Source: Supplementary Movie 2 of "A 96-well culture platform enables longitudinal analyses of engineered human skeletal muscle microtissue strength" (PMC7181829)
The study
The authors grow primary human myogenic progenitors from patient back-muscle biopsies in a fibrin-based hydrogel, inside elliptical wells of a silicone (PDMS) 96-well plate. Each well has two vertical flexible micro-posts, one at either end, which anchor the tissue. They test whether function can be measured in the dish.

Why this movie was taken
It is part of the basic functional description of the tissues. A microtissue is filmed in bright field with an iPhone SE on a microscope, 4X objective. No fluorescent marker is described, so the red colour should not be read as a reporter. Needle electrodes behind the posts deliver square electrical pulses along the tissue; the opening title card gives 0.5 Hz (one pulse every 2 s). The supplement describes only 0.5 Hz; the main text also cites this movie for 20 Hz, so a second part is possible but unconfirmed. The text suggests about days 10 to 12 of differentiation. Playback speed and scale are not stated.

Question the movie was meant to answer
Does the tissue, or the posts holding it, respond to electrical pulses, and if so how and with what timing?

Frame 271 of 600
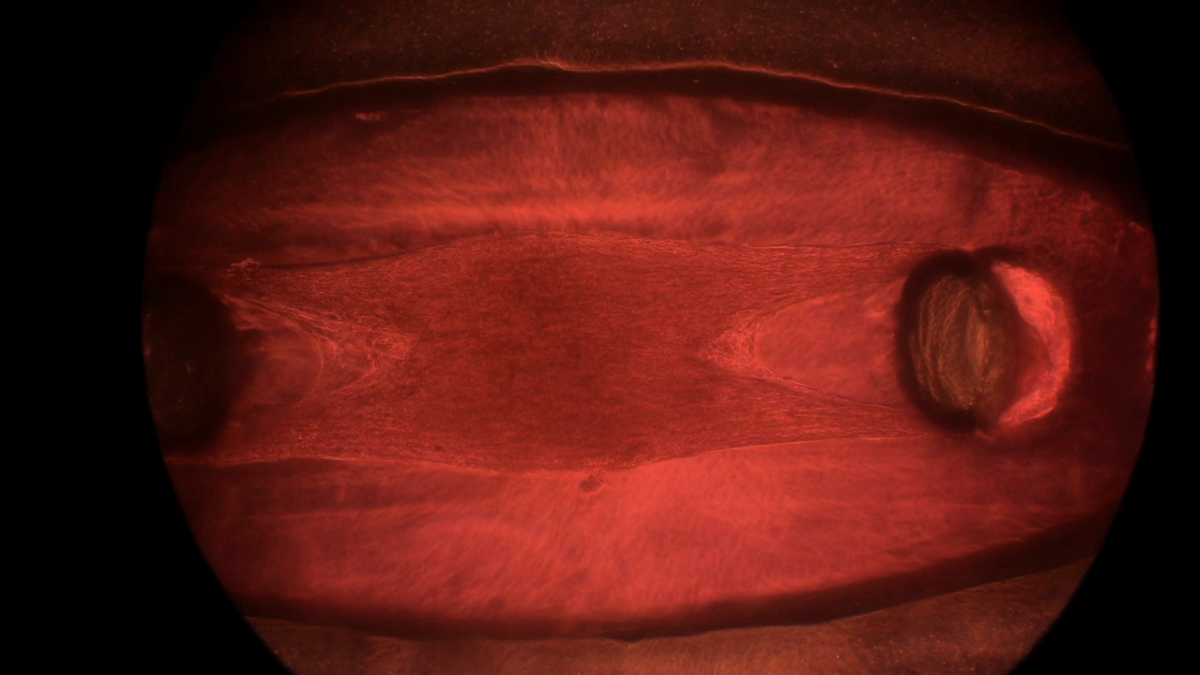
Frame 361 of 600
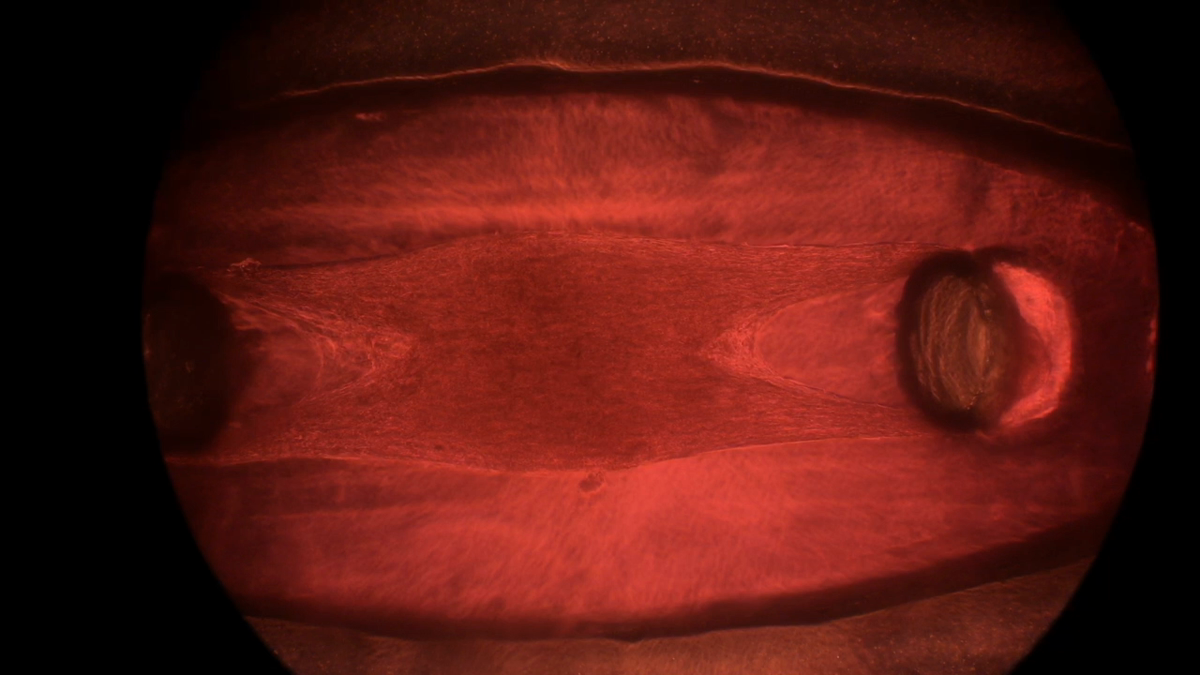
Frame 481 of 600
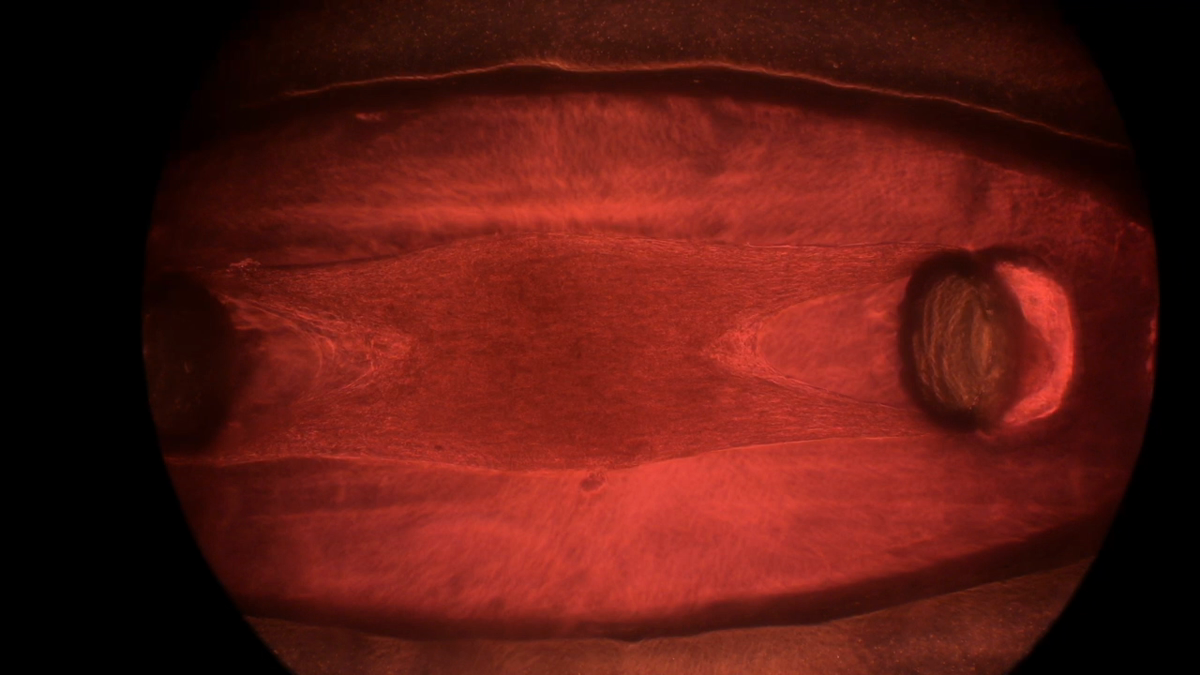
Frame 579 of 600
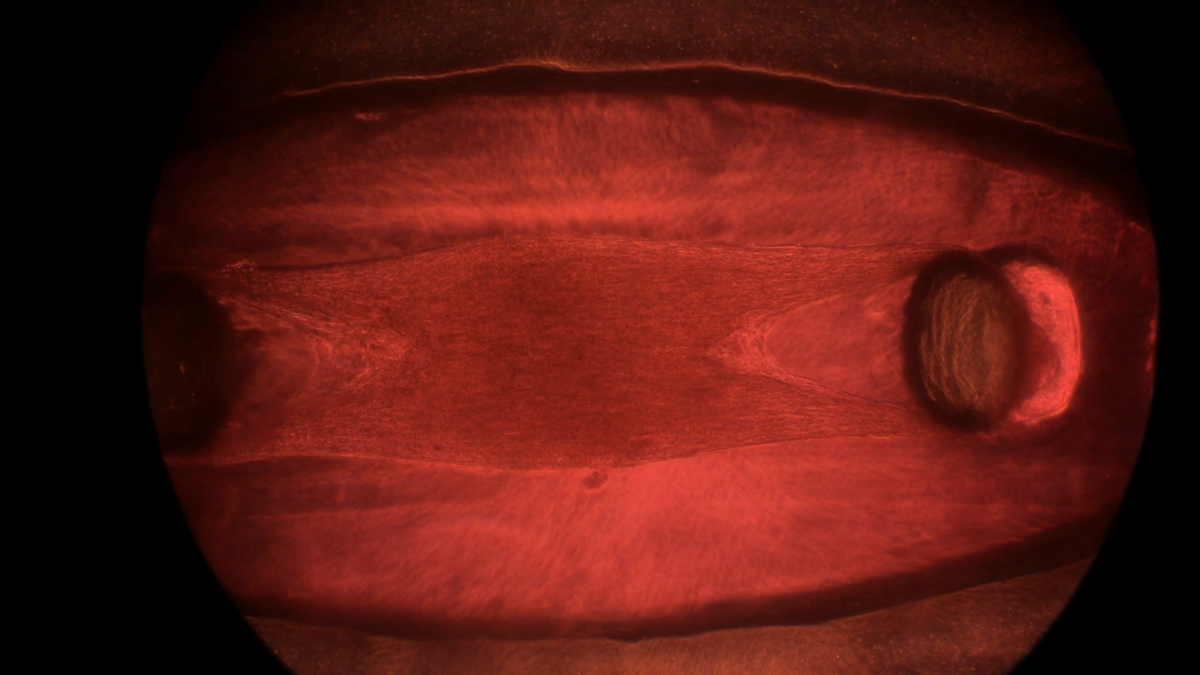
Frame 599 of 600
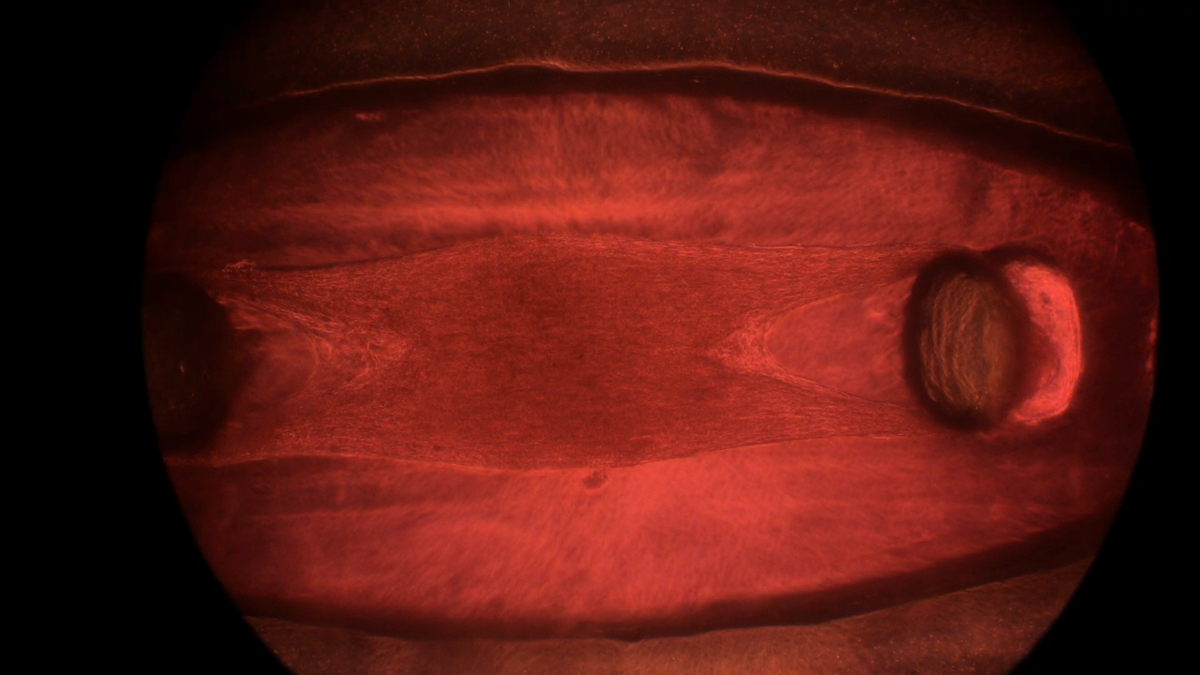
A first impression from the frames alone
The last contraction has only the first step, a natural separation of the two components. Seen: the sixth pull starts on the 60-frame rhythm, but the second step is absent. Its stroke is close to that of the earlier first steps, and the muscle is then silent to the end. Inference: the second step is not an obligatory mechanical rebound or a fixed late release of calcium after the first pull, because the first step can occur without it. This supports a separate trigger. There is a puzzle: if output was cut during a long pulse, the cut is itself a falling edge and might be expected to cause an early break response. Its absence suggests that the pulse was cut very soon after onset (in the refractory period, or too short to prepare a break response), was ramped down, or did not drive the second step.

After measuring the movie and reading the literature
Last twitch lacks its second, pulse-end half
In one filmed strip of lab-grown muscle, five of six electrically driven pulls had two parts 12 frames (0.4 s at the stated rate) apart and the sixth had only the first, most simply because the stimulator was switched off before that pulse ended, though no voltage record exists to prove it.

What could not be tested comes first. There is no voltage record, no variation of pulse width or polarity, and no untruncated comparison in another force movie. The missing second half is one event in one tissue. Cause is inferred.

What is seen is firm. The strip pulls six times on an exact 60-frame beat. In five of six pulls a second shortening starts exactly 12 frames after the first. The sixth begins on the beat at frame 502, its first part is 97% as large as the fifth's, but when the second part is due the tissue is already lengthening. It relaxes smoothly and stays silent.

Twelve of sixty frames is 20% of the cycle, the duty cycle given in the Methods. The first part therefore most likely answers the start of the pulse and the second its end. The sixth pull shows the second part need not follow the first, which supports the first reader's claim of a separate trigger.

The reader's puzzle, why cutting the pulse evoked nothing, has a plausible answer. Supplementary Fig. 6b shows a square wave centred near zero, about +2.5 to -2.5 V. The falling edge would then reverse the field, and switching off would give no reversal, at most a half-size step. The photograph is a setup check at about 1 Hz, so this is only somewhat more likely than not. The trace cannot date the cut: the sixth plateau falls short of the fifth by up to 0.22 px, less than the 0.40 px change from fourth to fifth, but earlier pulls show no steady decline.

Several measurements resist a simple story. Two copies of the sixth pull do not rebuild the others (R2 0.61-0.89), and the second component is larger and later than the first. The second step moves the tissue in a different pattern, more at x=460 (15 of 15 comparisons) and less at x=540 (14 of 15). Field reversal could do this, as in some fibres in PMC4743112; so could summation on shortened tissue.

For this film, a full '0.5 Hz twitch' is 12.8-14.6 px against 7.0 px for the single response and about 21 px for the tetanus.

Of four other movies opened, none tests the doublet; 0 of 4 calcium trains shows a clearly truncated last response. The paper supplies the settings but, in the passages read, not the doublet. The same group's stimulation study (PMC12310163) could not be opened. I score this as an ordinary consequence of the waveform, modest in interest.

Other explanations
1. Passive break response to a 0-to-5 V pulse, with the sixth pulse cut very early, ramped down or left open-circuit: about 20%. For: the Methods say only '5 V amplitude'; an open-circuit switch-off could also remove a break response; the sixth trace runs up to 0.22 px short by +11. Against: zero near mid-wave in the photo; no large early fall.
2. A full sixth pulse whose falling edge failed to excite: about 6%. For: first steps shrink slightly in contractions 5 and 6. Against: the fifth second step is full size (-2.86 px), and no seventh contraction appears at frame 562.
3. Mechanical rebound or an obligatory late calcium release: about 2%. Against: 1 of 6 contractions has a nearly full first step without it; fixed 12-frame gap in 5 of 5. For: the later, larger second component is not a simple twitch copy; S1 was not tracked as a control.
4. Edit, focus change or camera motion: about 1%. Against: steady wall, smooth relaxation, no splice seen.
5. The sixth is spontaneous: about 1%. Against: exactly 60 frames after the fifth.

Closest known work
Nearest paper opened: PMC4743112 (passages). Dissociated adult fibres under brief alternating-polarity pulses: most contract uniformly to either polarity, a minority at alternating ends. Same: either polarity can excite, and polarity can change where contraction occurs. Differs: 0.5-1 ms pulses, single fibres. Left as new: only that one engineered human tissue shows a second response at the time a 400 ms pulse should end, and one final contraction without it.

PMC7181829 (source, passages): gives the duty cycle and waveform photo; no doublet described in passages read.

PMC12882220 (opened, passages): same lab and platform, 0.5 Hz, 5 V, 80 ms pulses; first two contractions often irregular and excluded. No two-edge response in passages read.

PMC11464147 (opened, passages): engineered human muscle, 4 ms pulses; no two-edge response found.

PMC12310163 (Tiper et al. 2025, stimulation optimisation in these tissues): requested, not in the open collection, NOT read. It may already report a pulse-width effect of this kind.

Make-and-break excitation is textbook knowledge (not retrieved here).

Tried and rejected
- Post tracking by phase correlation locked in jumps to the fixed dark surround; replaced by patch tracking. The first patch script crashed.
- Contractions 2-5 as the sum of two copies of the sixth: failed (R2 0.61-0.89, best lag 15-18, not 12). This counts against a simple 'two identical twitches' reading.
- Dating the switch-off from an early fall: inconclusive.
- My earlier statement that the sixth plateau merely continues a steady decline is narrowed: in tissue only the fourth-to-fifth change supports it.
- Folding S7 calcium by phase: too scattered and undersampled.
- Left post and patches over dark or uneven regions gave no usable motion.
- S1 was opened and viewed but its contractions were not tracked.
- Nine searches found no paper describing this doublet; absence from title-and-abstract search is weak evidence.

